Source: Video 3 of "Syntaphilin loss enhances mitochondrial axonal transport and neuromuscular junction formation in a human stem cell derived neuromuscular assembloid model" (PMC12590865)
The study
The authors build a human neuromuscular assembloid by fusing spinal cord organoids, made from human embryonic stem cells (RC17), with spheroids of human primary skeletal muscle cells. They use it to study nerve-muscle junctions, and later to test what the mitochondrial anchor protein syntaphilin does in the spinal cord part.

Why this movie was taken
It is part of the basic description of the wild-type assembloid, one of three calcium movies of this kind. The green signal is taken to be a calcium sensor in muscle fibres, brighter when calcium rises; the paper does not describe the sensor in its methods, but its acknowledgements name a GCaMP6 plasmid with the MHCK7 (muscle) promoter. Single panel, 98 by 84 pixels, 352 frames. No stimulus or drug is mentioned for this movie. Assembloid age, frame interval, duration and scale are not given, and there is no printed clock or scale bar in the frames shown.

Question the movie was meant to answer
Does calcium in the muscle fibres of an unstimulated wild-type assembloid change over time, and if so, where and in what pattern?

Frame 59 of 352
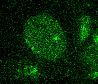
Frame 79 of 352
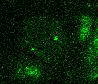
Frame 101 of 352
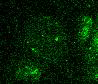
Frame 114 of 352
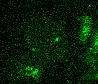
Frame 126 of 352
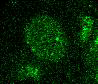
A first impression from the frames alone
Calcium rises beneath the surface membrane before it reaches the cell's core. Seen: in several rises the side margins are brighter than the interior at the same level. At 161 the core still looks darker than the rim, while one frame after such rises (59, 126, 162, 231, 278) the cell is nearly even. Line-by-line image capture cannot brighten both sides and spare the middle at the same level. Because the falling phase is even, a fixed lack of sensor in the core is also a poor explanation. Inference: depolarisation triggers release near the surface, and inward spread is slow because T-tubules are sparse in an immature fibre. Two other explanations remain: a central zone rich in nuclei, where calcium follows the cytosol with a delay, or calcium entry across the surface membrane. If real, this is an optical readout of how mature excitation-contraction coupling is in the assembloid.

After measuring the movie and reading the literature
Calcium rises first at one cell's edge
In one human muscle cell grown together with spinal cord tissue, 4 of 5 spontaneous calcium pulses that the microscope caught mid-rise were clearly brighter along both edges than in the middle, and one frame later the difference had gone; a second cell in another movie did not do this.

A muscle cell is switched on at its surface. In a mature fibre, membrane tubules carry the signal inward, so edge and core release calcium almost together. Young fibres pass through a stage without tubules, when the edge might lead.

The evidence against a general claim comes first. This is one cell. One of its five partway rises (frame 10) is too weak to count. The one other cell that could be tested, a rounded lobe in Video 4, shows no edge lead in 21 partway rises: margin/core 0.91 against 1.03 in falls, and 0.84-0.88 in the freshest rows. Video 2's fibres are too thin to test.

Within the oval cell, the observation holds. It fired 28 counted events, one of them added by hand. In 4 of the 5 caught rising (58, 125, 230, 277) both margins are brighter than the core on the same rows. After correction for fixed brightness the excess is 1.3 to 1.7 fold, in 20 or 21 of 21 rows. All five following frames lack it (0.90-1.01), and fifteen falling frames average 0.97. Frames 230 and 231, similar in level but opposite in phase, give 1.70 and 0.90. With a static map from falling frames only, partials differ from falls at p=0.0003, and the excess grows with freshness (Spearman 0.70; 0.48 without the partials). One falling frame, 80, stays high without explanation. Frame 161 is a poor example (7%), and some late-movie excess is a static dim patch.

The bottom-bright look is probably the scan running downward. Video 4 shows a horizontal boundary crossing neighbouring fibres, but Video 3's falls give no support, so a bottom-first wave is not excluded.

Seen: the edge leads the core in this cell. Untested: why. Surface-triggered release with a late or weak core is my best reading, at 60%; missing tubules as its cause, 35%. Calcium entry across the membrane would look the same. No dye, drug, age, line time or scale is available. The proposed use as a readout of assembloid maturity is not supported.

The paper says only that spontaneous calcium waves were seen, and the figures opened plot none. The nearest known result is edge-first calcium in atrial heart cells without tubules. What is left as new is the setting alone. Fast line scans across many fibres, with tubule and nuclear dyes and with external calcium removed, would settle it.

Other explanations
Surface calcium entry (L-type or fetal acetylcholine receptors; CHRNG transcript is present in these assembloids): about 20%. Gives the same picture; only external calcium removal would separate it.
Bottom-first wave with a curved front instead of raster: about 10%. For: 5 of 5 partials are bottom-bright and Video 3's falls show no raster gradient. Against: Video 4's horizontal boundaries, if settings were shared. Margins would still lead the core at each level, but the start would be local and not the whole surface.
Nuclei-rich core filling late: about 7%. For: it would give a lag, and a faint dim patch appears late. Against: the core matches or slightly exceeds the margin one frame later (mean ratio 0.95), while round holes in Video 4 (possibly nuclei or vacuoles) stay dark at every phase.
Fixed sensor or optical unevenness, saturation, compression, drift or contraction: about 3% together. Static correction leaves the excess; saturation would hide it; outlines follow a slow drift; similar processing gives no margin lead in Video 4, and a 30% core deficit put in there by scaling reads 1.31, an arithmetic check only.

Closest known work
Nearest: PMC9855423 (passages read), rabbit atrial heart cells lacking T-tubules: calcium rises first and fastest under the surface, later in the centre. Same: margin first, core later within a cell. Differs: heart, paced, fast line scans, calcium-induced release.
PMC3156648 (passages read), review: all differentiating muscle fibres pass through a stage without T-tubules, with peripheral coupling; no such imaging in the passages read.
PMC5593883 (passages read), C2C12 myotubes: triggered calcium spreads through the whole cell in under 25 ms; no margin-core comparison in the passages read.
PMC3184157 (passages read), Bin1 knockdown in adult mouse fibres: disrupted T-tubules give lower amplitude and breaks in the transient; a different pattern.
PMC13337066 (passages read), human neuromuscular organoids: calcium imaging of neurons, not muscle margin and core.
Left as new: only the setting, a spontaneous rise in one human assembloid muscle cell. Ten searches of titles and abstracts found no such report; that is a limited search.

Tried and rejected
Repeat in Video 4: came out against, with the margin behind the core even in the freshest rows (0.84-0.88). The left side carries more of this than the right with one reference (0.70 and 1.02), so the opposite sign there is not secure; the lack of a lead is.
Frame 10 as a fifth example: range includes 1.
Frame 161 as a strong example: excess only 7%.
Late falls with margin above core (268, 295): mostly a static dim patch; 1.07 and 1.00 after correction.
Frame 80, a fall by my grouping, stays high (1.13; 1.17): unexplained.
Decay slope as proof of scan direction in Video 3: no support.
Conversion of the lag to time or distance: not possible without line time and scale.
Right-hand fibre of Video 4: low in rises and falls alike, so uninformative.

